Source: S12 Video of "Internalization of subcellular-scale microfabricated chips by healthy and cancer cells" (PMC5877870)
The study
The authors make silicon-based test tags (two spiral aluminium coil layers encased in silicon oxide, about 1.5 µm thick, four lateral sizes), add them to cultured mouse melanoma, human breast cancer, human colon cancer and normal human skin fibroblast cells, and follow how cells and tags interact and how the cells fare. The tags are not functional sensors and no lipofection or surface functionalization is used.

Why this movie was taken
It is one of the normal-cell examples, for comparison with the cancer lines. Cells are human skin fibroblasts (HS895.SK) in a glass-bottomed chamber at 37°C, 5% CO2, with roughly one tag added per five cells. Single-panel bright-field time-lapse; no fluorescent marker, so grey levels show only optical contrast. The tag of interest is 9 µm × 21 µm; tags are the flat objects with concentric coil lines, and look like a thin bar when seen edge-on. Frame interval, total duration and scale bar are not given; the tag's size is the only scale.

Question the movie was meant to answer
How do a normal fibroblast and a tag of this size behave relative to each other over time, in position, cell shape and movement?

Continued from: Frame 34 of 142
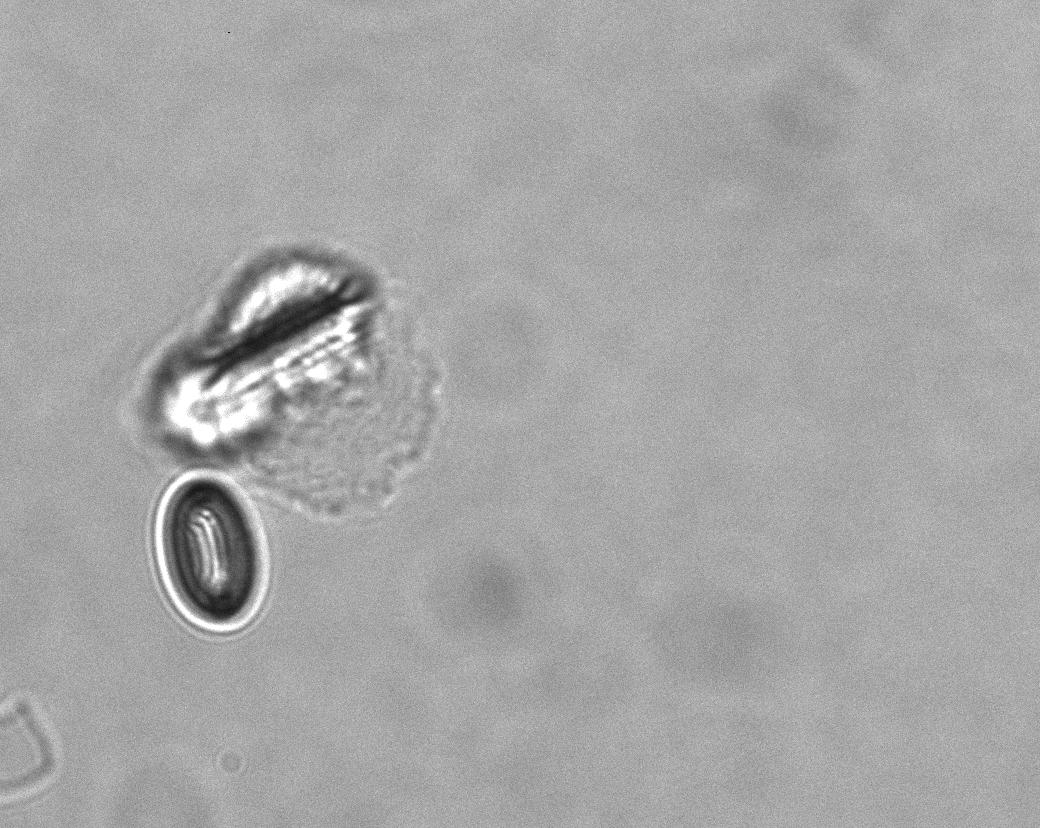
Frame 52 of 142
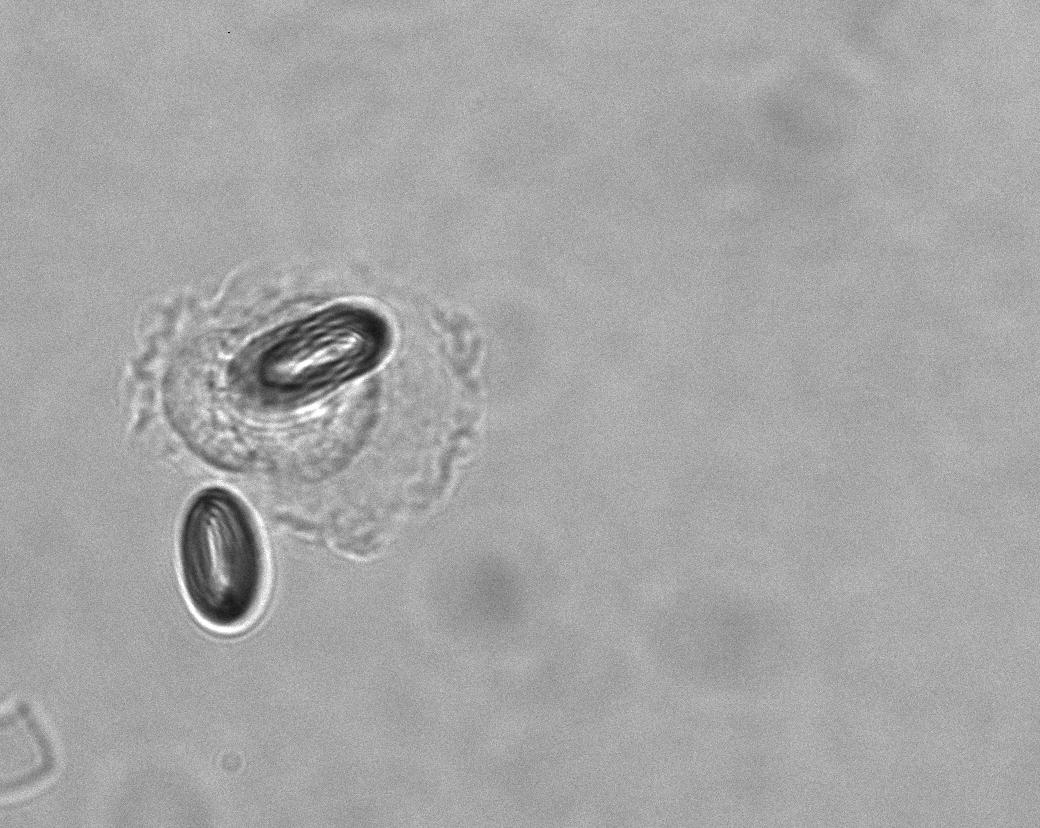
The fibroblast finally flattens and spreads in nearly all directions, with the tag still associated. The plate first tips from edge-on, exposing its coils, while a rounded lobe stays beside the fan. In the last several frames that lobe loses its refractility and sinks into a low, granular body, and a ruffled margin now surrounds it. The fan's far edge advances about 4 µm beyond its earlier limit, so this is real protrusion. Actin polymerisation probably drives it while new integrin adhesions hold the flattened shape.

The bright lobe on the tag's far flank vanishes as the plate tips, leaving no cell outline there for a few frames; a dark-edged rim of cell then rises along that flank again. Part of what I read as cytoplasm on both sides was therefore probably refraction from the upright plate, and wrapping is less secure. The tag ends lying obliquely over or within the body, one end sharp and the other blurred.

As the lobe sinks, its rounded outline meets a second rounded granular contour beneath the tag at a notch. Two cells spreading against each other, probably the former neighbour and the tag-bearing cell, fit this well, although the ruffled margin is continuous around both. The free tag shifts and tilts slightly in the last frame, probably nudged by the body, which had just reached it.

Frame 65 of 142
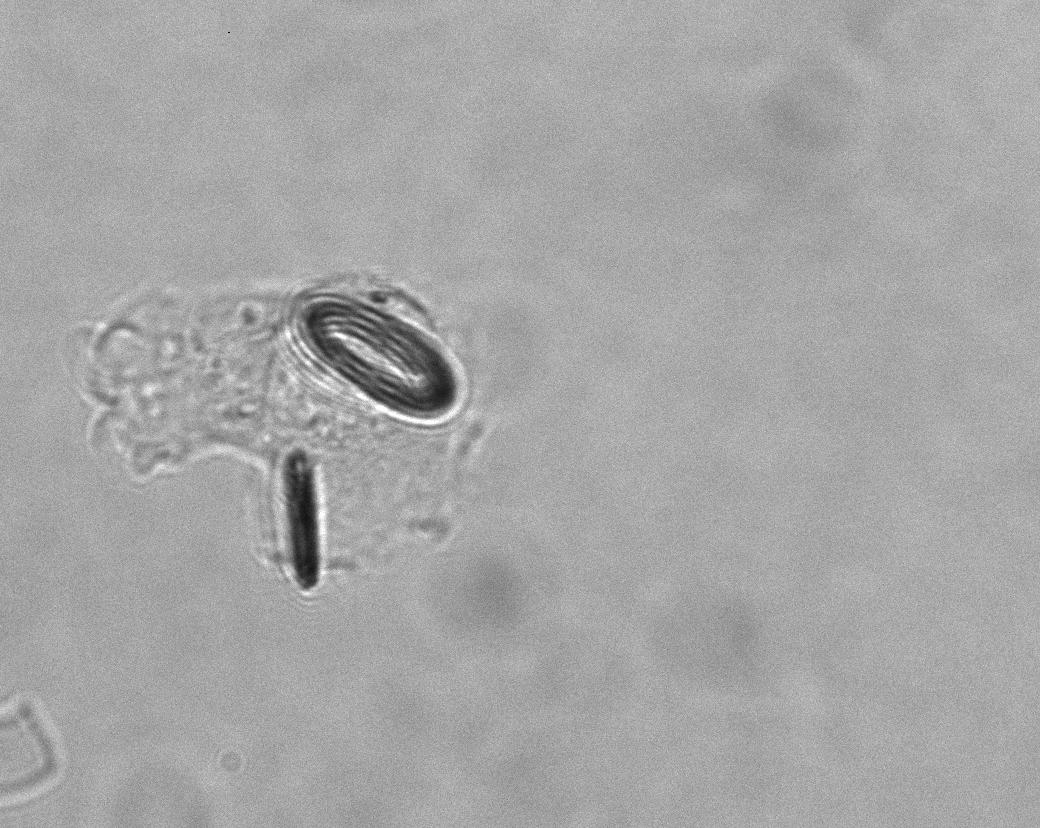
The spread cells become flatter and more polarised, and then engage the second tag. The rounded outlines fade in the first few frames as their contents spread into a thin, granular layer, but a faint straight seam remains between the side carrying the first tag and the side away from it. Two closely apposed or overlapping cells would leave such a border, so two cells remain likely, though a fold in one cell could look similar. A ruffled lobe extends about 5 µm on the side away from the first tag, while the opposite margin withdraws slightly. Actin polymerisation probably drives this front, with actomyosin contracting elsewhere.

The first tag rotates roughly 55° with its coils in view, staying near the withdrawing side. Spreading and cortical flow probably turn it, but whether it lies on or inside the cell is unresolved.

The shorter second tag stays beside the margin, pivoting slightly and tilting once for a single frame. In the final step it abruptly flips edge-on and shifts about 11 µm into the cell's footprint. A cell probably adhered to it and pulled, though toppling under membrane tension is possible. The smooth concave edge beside it suggests a margin under tension; uptake is not shown.

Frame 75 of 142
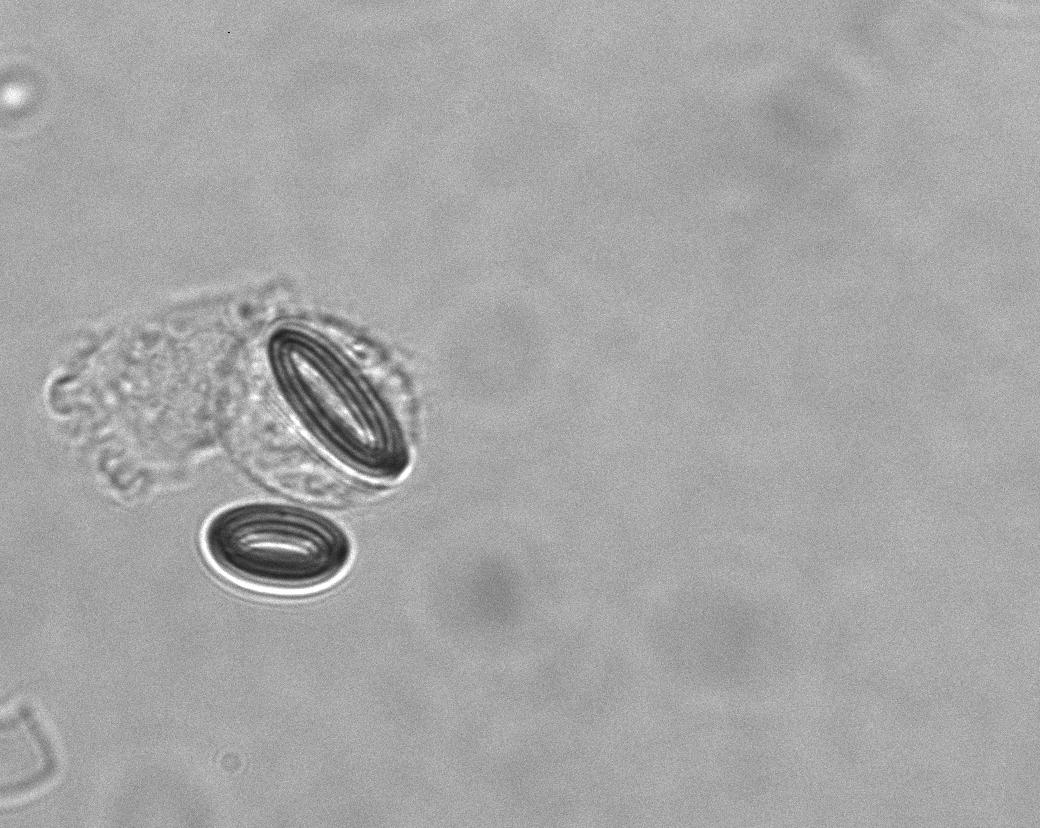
The pair becomes more polarised: the ruffled front advances about 5 µm, mostly in the first half of the interval, while the sheet on the opposite, lower side withdraws about 9 µm. Actin polymerisation probably drives the front, with rear adhesions releasing under actomyosin tension. The withdrawing part then gathers into a rounded body around the first tag, and the seam between it and the granular front strengthens into a smooth contour. Because this border grows out of the earlier seam, a tag-bearing cell drawing in beside a spread, tag-free one fits best, although contraction of one cell's rear remains possible.

The first tag stays within that rounded outline, shifting with it and turning modestly; whether it lies on or inside the cell remains unresolved.

The second tag swivels, tips from edge-on to expose its coils, goes edge-on once more and ends outside the withdrawn margin. It swings repeatedly, and late on shifts about 6 µm in the front's direction while still beside the body, suggesting a loose attachment. The earlier pull into the footprint therefore did not lead to uptake.

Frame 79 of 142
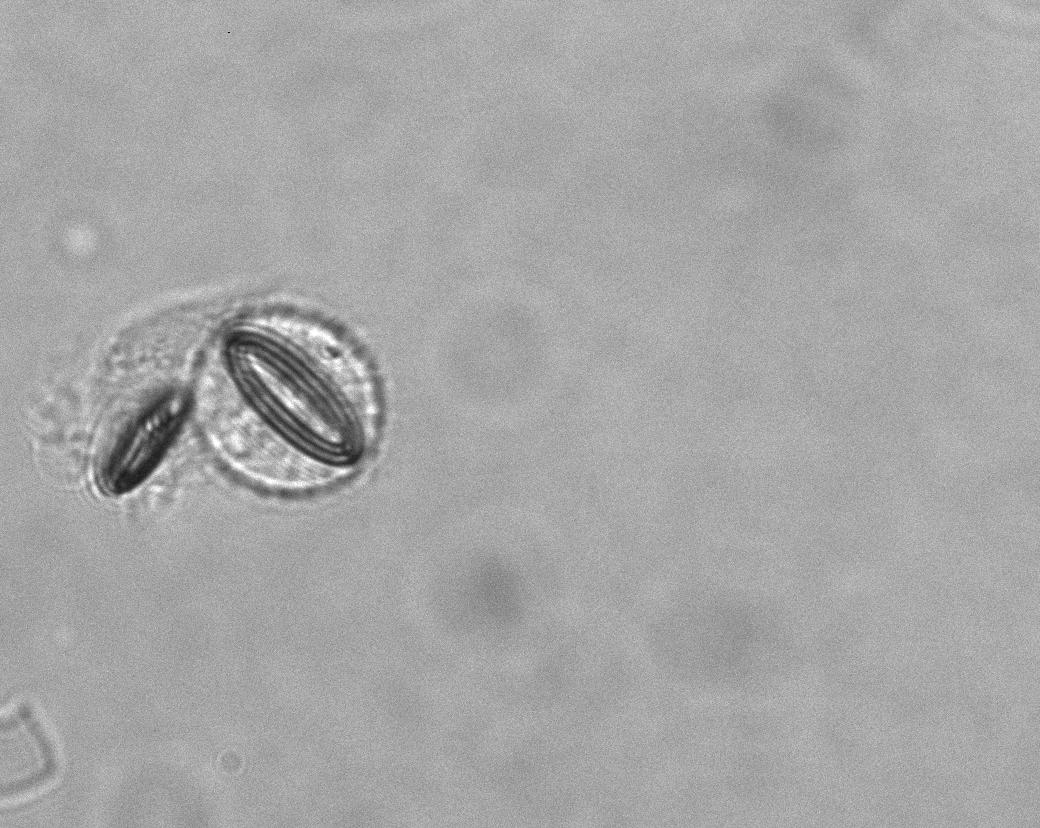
The tag-bearing cell contracts into a nearly spherical body, about 20 µm across, while the thin front stays spread with little net advance. Cortical actomyosin probably rounds it up as most of its flat margin withdraws. The contour between body and sheet sharpens steadily. The rounded body is also about the size of the tag-bearing body at the start, roughly 18 by 22 µm, so it need not include the neighbour's contents. Two cells, one rounded with the first tag and one spread beside it, now look more likely than one cell's contracted rear, although I cannot exclude a narrow connection.

The first tag shifts about 5 µm toward the front with this body, barely turning. Its lower end, which had reached the outline with a bright fringe, now lies inside a continuous rim and the fringe is gone. That strengthens the case for enclosure, but membrane above and below the plate is not resolved.

The second tag first slides and swivels along the body's edge. It then jumps about 12 µm in the final step, tipping almost edge-on into the cleft and over the sheet. Adhesion to the sheet and traction by its cortex probably pulled it there; uptake is not shown.

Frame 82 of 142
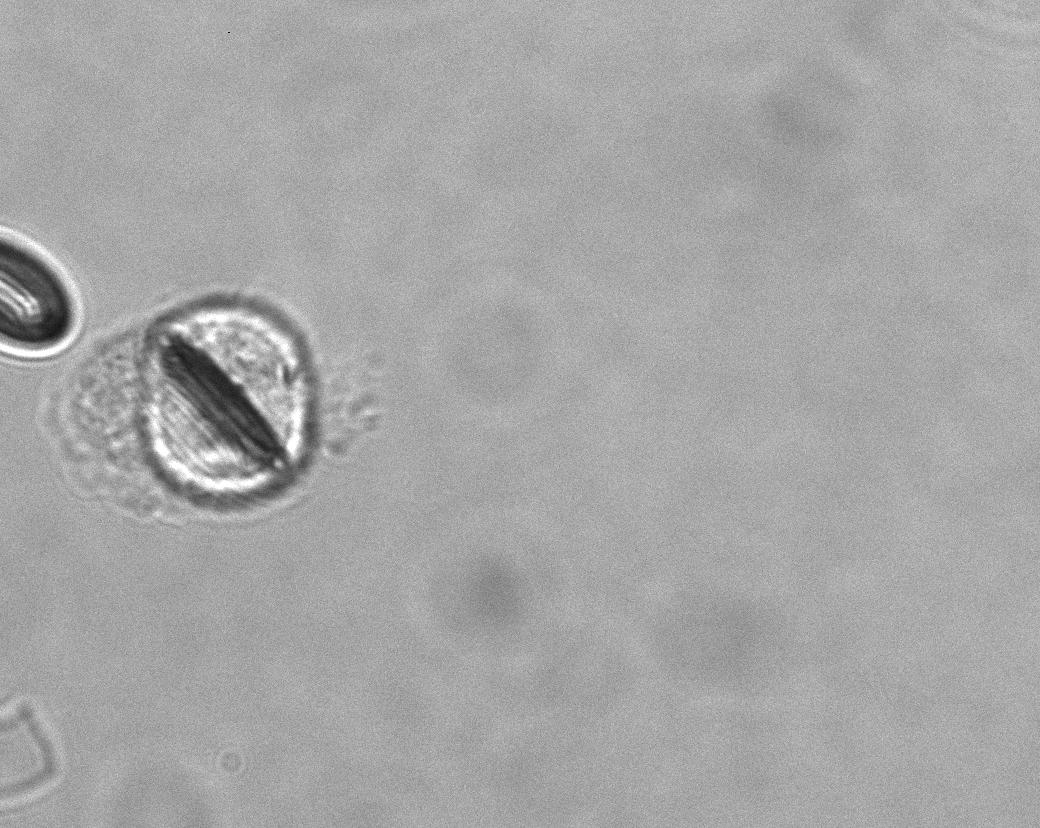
The second tag comes off the spread cell while the tag-bearing cell keeps the first. In one frame the second tag slides about 13 µm off the sheet to its outer edge, then moves about 7 µm further and stops just clear of it. A broken weak adhesion fits best, so the traction I inferred earlier produced neither uptake nor lasting attachment.

The rounded body rocks about 7 µm over the spread sheet, mostly in the last two frames. The first tag travels with it and abruptly tips edge-on in the final frame, probably as the body rolls. The outline bulges into corners near both tag ends but stays continuous, as expected if a rigid plate strains a tense cortex from within. Enclosure is more likely, though not proven.

Behind the body, ragged granular material appears within its former footprint, so some adherent membrane had stayed on the glass beneath it. The body now overlies part of the sheet on its other side. A rounded cell riding over a spread neighbour fits this and the earlier seam, though one cell rocking on its own sheet is not excluded.

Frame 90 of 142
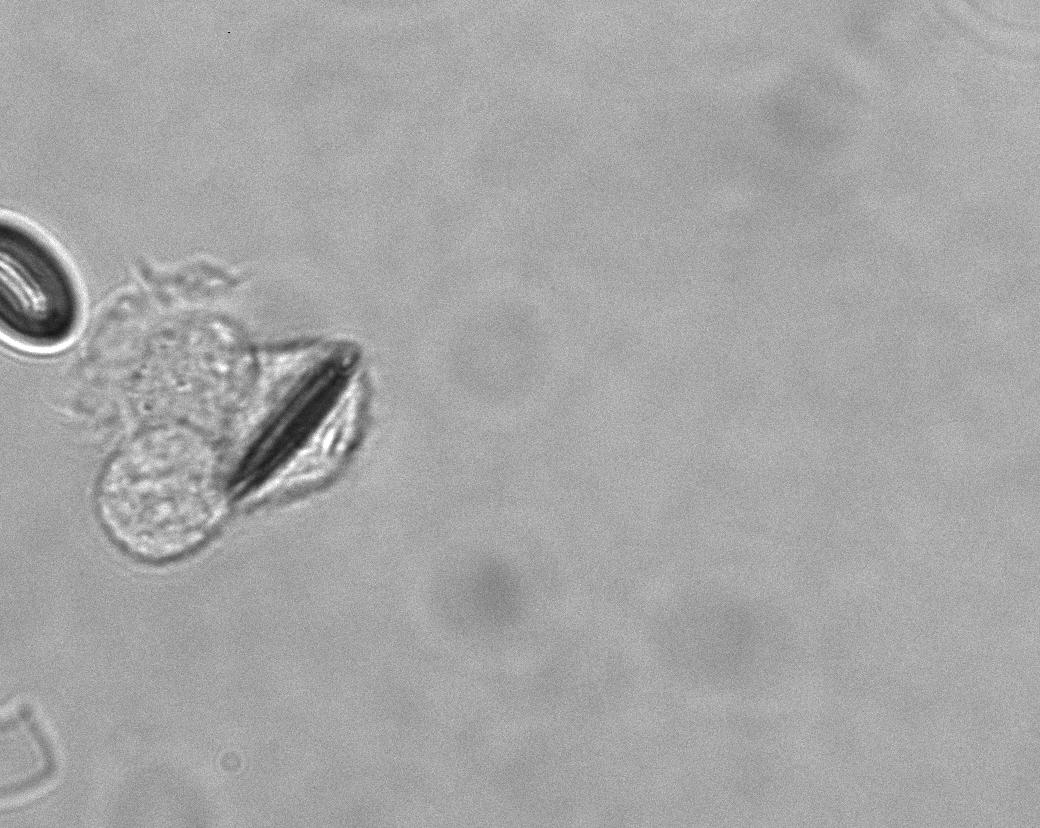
The rounded, tag-bearing cell constricts into two lobes. A furrow first pinches its roughly 20 µm body, with the tag spanning both lobes. Two frames later the lower lobe is a distinct sphere about 15 µm across, without the tag, and it stays in contact while losing its bright refractility. Cortical actomyosin probably drives the constriction. It could be cytokinesis, a large cortical protrusion squeezed out beside the rigid plate, or two overlapped cells sliding apart; no chromosomes or midbody are resolved. In the last two frames the sphere's outline runs smoothly into that of the tag-bearing part, which argues against completed separation.

The tag stays with the upper part, rotates roughly 80° and exposes its coils before returning edge-on. In the last few frames this part pulls away from a third granular body with a ragged sheet, probably the spread neighbour, which favours two original cells. The tag-bearing outline is stretched into a tent from one tag tip, while the other tip sits at the junction with the sphere. The rigid plate apparently did not block constriction, and one side kept it; complete enclosure is still unproven.

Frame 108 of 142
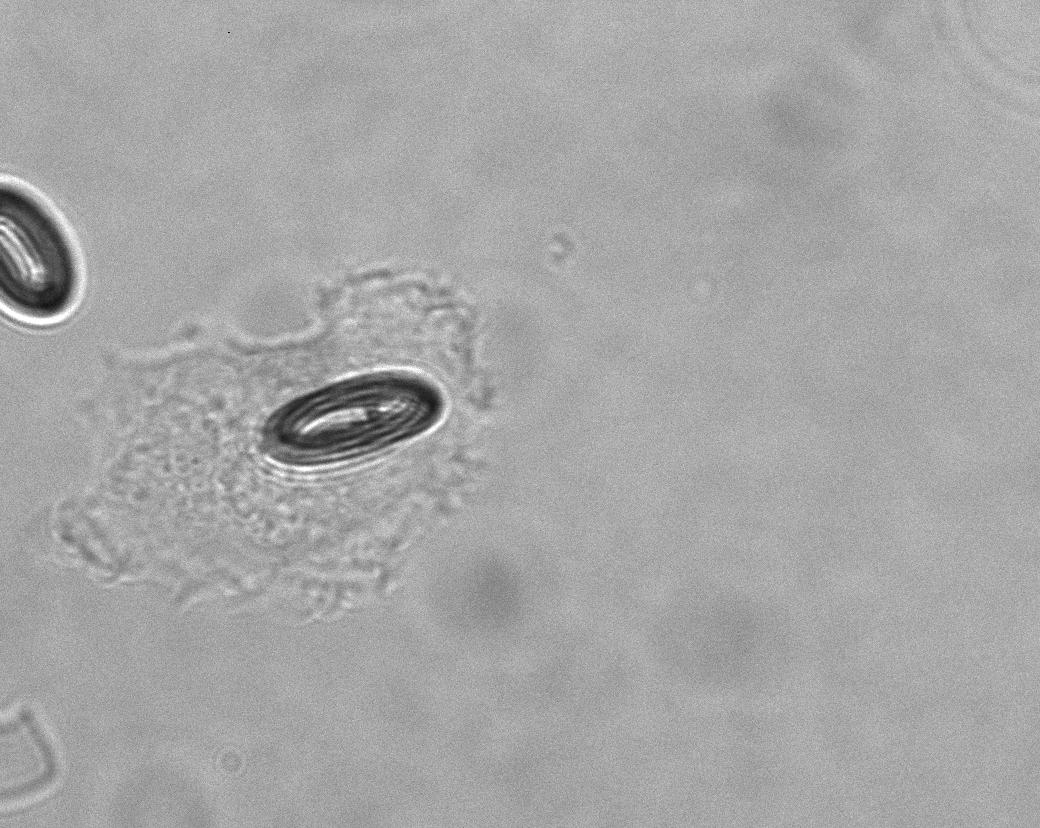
The separate lobes merge into one outline and the cell material spreads again. The border between the sphere and the third granular body fades first, and within about six frames a single rounded contour holds both together with the tag, above a thin sheet. A cortical protrusion sinking back would explain the sphere, but not the loss of the third body's border. Cells flattening over one another would hide their borders, and a failed division or fusion could do the same; bright-field contrast cannot separate these.

The rounded contour then flattens quickly. A ruffled skirt surrounds the fading body, and its margin advances about 12 µm on the side away from the second tag, leaving one granular sheet nearly 50 µm across. Actin polymerisation probably drives this while adhesions hold the sheet down; the smooth concave edge suggests tension between anchored points.

The first tag rotates about 35°, tips to expose its coils and shifts about 7 µm the same way, remaining within the footprint. It is therefore carried through spreading, but could still lie on top or inside. The second tag stays detached: it pivots briefly and swings back in the first few frames, then lies still.

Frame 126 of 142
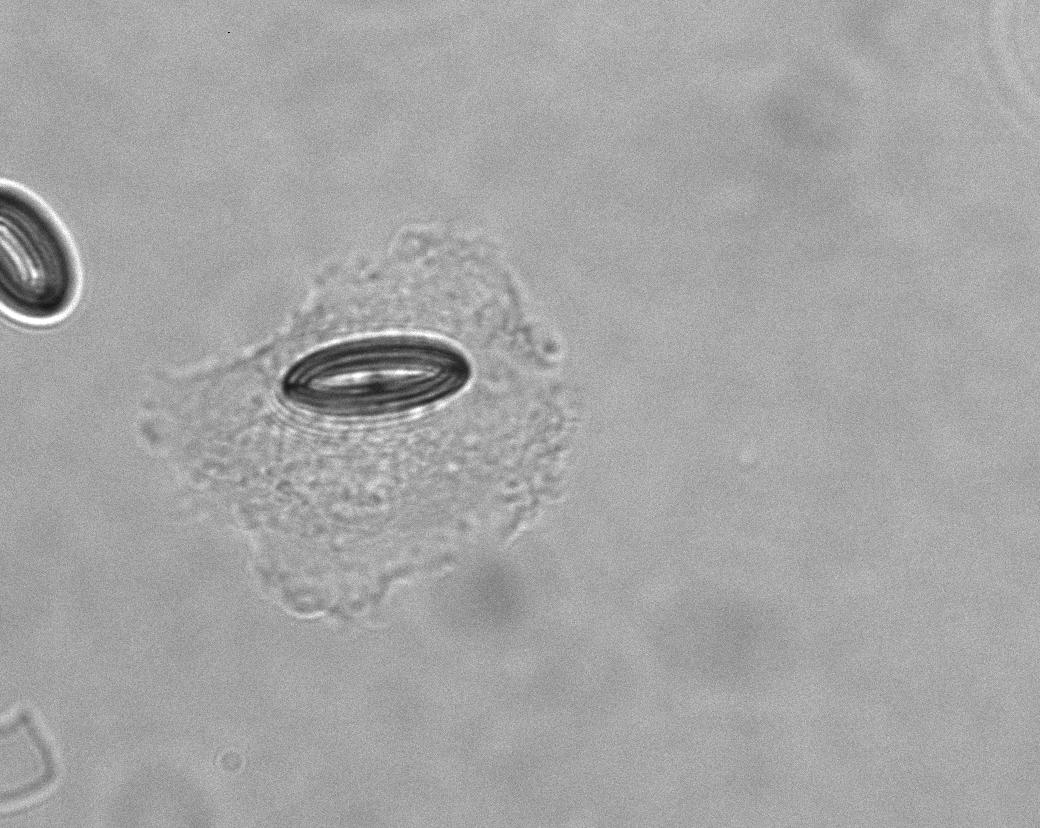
The fibroblast now migrates as a spread, polarised cell and carries the first tag with it. Its ruffled front, on the side away from the second tag, advances fairly steadily by about 8 µm, probably through actin polymerisation against new integrin adhesions. The rear behaves differently: its lower corner holds its ground as a drawn-out tail, then abruptly withdraws about 8 µm midway through the interval. That fits adhesions yielding under actomyosin tension. The concave edge facing the second tag then largely straightens and a new lobe forms on the lower side.

The first tag barely shifts until the tail releases, then moves about 5 µm in the cell's general direction, turning roughly 10°. This timing suggests that it follows the contractile cell body rather than the leading edge. It could still lie on the cell's surface or inside it. The second tag stays still, so this is real migration. One continuous outline with no visible internal boundary now looks like a single cell, although two closely overlapping, thin cells could lack a visible border.

